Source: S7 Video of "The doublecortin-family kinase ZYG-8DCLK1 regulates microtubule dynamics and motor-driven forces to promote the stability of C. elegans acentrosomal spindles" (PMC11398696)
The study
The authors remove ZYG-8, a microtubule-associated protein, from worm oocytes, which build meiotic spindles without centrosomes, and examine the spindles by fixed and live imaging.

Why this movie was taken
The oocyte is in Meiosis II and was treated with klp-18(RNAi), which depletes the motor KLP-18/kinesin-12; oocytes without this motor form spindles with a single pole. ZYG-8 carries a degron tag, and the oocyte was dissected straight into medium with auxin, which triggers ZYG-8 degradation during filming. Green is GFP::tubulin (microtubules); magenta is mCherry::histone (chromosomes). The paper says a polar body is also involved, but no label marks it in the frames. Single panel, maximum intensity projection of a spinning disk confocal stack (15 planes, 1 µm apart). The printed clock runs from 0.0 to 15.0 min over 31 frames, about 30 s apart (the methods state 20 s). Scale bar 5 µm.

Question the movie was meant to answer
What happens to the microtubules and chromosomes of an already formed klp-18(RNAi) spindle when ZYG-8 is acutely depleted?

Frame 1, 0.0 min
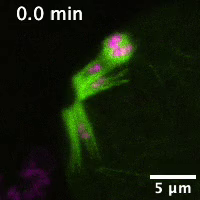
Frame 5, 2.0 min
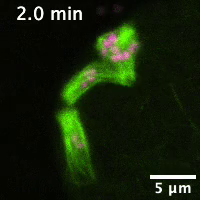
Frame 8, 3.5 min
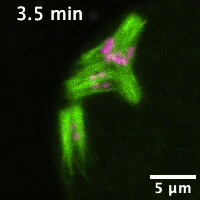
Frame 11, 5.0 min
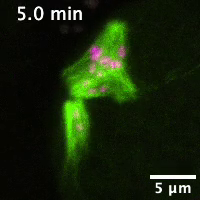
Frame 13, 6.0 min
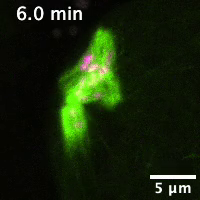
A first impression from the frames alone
Free bundle ends are captured by the neighbouring array, and a dense pole-like corner appears at the contact. Seen: at 0.0 min the fan's bundles splay freely into cytoplasm. Over about 1 min they draw in toward the round body, by 1.5 to 2.0 min they form one curved bridge, and a dense tubulin corner then lies at its far end. Inference: the fan's free ends are probably plus ends, so a dense pole-like focus on that side means minus ends were delivered there by sliding, or the focus belonged to the other array and captured the bundles. This local event turns a one-sided fan into a unit with two ends, before the arms have fully extended. Rotation of a pole that already existed could look similar.

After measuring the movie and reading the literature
Bundles join a neighbour's newly growing spindle end
In one film of a worm egg, loose microtubule bundles become attached to a neighbouring round mass of chromosomes and microtubules, and the dense corner at the junction is more likely one end of that mass as it stretches both ways than a pole made by the bundles.

What cannot be answered comes first: this film has no polarity marker, so it cannot show whether the dense corner is a minus-end pole. It is one event, and none of the four other movies opened has a fan beside a round body.

The oocyte starts with a round body rich in chromosomes and two fans of bundles. The first reader saw the upper fan's loose bundles close onto the body and a dense corner appear. That is in the pixels: the gap is clear at 0.0 min and gone by 1.5 min, and signal in the corner region rises about eightfold by 2.5 min, without splice or meaningful saturation. But the upper bundles already touched the body, and part of the closing is the body's edge advancing.

The body stretches both ways. At or beyond the fan's tips, its top and bottom edges each move 7 px in the first minute, before full contact. The upper end becomes as bright as the corner with no fan there, chromatin stays between the ends, and the fan does not visibly lose tubulin. This favours the first reader's second alternative: the corner belongs mainly to the body's own array, which caught the bundles.

Several measurements go the other way. After contact the fan-side end moves 22 px against 11, and most brightening comes then. The fan's own pole slides away while its tips stay put. The lower fan also brightens at its far end, though it stays splayed. The two tubulin peaks inside the body at 0.0 min straddle chromosomes and may be a shadow, so they are not used. Rotation of a ready-made array could also look symmetric. I therefore hold the reading at about 65%.

In the other auxin movie with BMK-1, S6, a two-ended bundle unit and a small corner form without a neighbour, so contact is not needed for a second end. Controls S5, S8 and S9 show no such corner, but their geometry differs, so they do not test the capture.

The source paper reports this movie as a monopole that reorganises, takes up the polar body, and passes through a multipolar to a bipolar state. Its Figs 4, 5 and 6 show minus ends displaced after ZYG-8 loss and almost none without BMK-1. The nearest other paper opened, PMC8963883, shows freed chromosomes rebuilding bipolar spindles. What remains unreported is a local detail: one array's bundles joining another's growing end, seen once.

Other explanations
1. Fan-driven corner: sliding brings minus ends to the fan's far side (about 15%). For: post-contact surge, faster fan-side growth, lower fan also brightening distally, peripheral ASPM-1 on monopole bundles in Fig 4A-C. Against: equal early growth on the fan-free side, an equally dense upper end, no focused end on the lower fan.
2. Rotation of a ready-made two-ended array from end-on into view (about 15%). For: round outline at start, maximum projection, symmetric early growth is also what tilt gives. Against: smooth growth to 9.5 um over 4 min and rising body-region signal; a maximum projection under-reports axial bundles, so this is not excluded.
3. Overlap in projection without contact (about 5%): the bridge stays joined and moves with the corner through frame 9.
A mixed origin, the body's own end later reinforced by fan microtubules, lies inside the best explanation and is not separable from it here.

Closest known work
PMC11398696 (opened): nearest; same movie, multipolar reorganisation, polar-body uptake, outward minus-end sorting. Left over: the bundle contact and which array supplies the corner.
PMC8963883 (opened, passages): klp-18(RNAi) plus dynein removal; chromosomes freed from monopoles rebuild small bipolar spindles through BMK-1. Same: a chromatin mass makes its own two-ended array without KLP-18. Differs: dynein removal, no capture of a neighbour.
PMC7328010 (opened, passages): ASPM-1 pole foci coalesce in normal meiosis I. Same: foci join. Differs: ZYG-8 and KLP-18 present.
PMC7571700 (opened, passages): klp-18 mutants usually extrude polar bodies; chromosomes released back in 3/11 oocytes was after MEI-1 knockdown, not klp-18, so it is only distantly related.
PMC9851561 (search abstract only, not opened): pole coalescence needs ZYG-9/TAC-1.

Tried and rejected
Splice or saturation artefact: rejected. Pure swing of bundles into the body: rejected as the whole story. My first evidence of two poles already inside the body at 0.0 min: withdrawn as a likely chromatin shadow. My first claim that S6 shows no corner: corrected. My first use of the lower fan as a clean negative: weakened, since it brightens distally. Whole-field signal rise replaced by body-region signal. Body identity: about 3.2 times the upper fan's chromatin, display-scaled and near saturation, so it cannot tell a polar body from the main spindle mass.

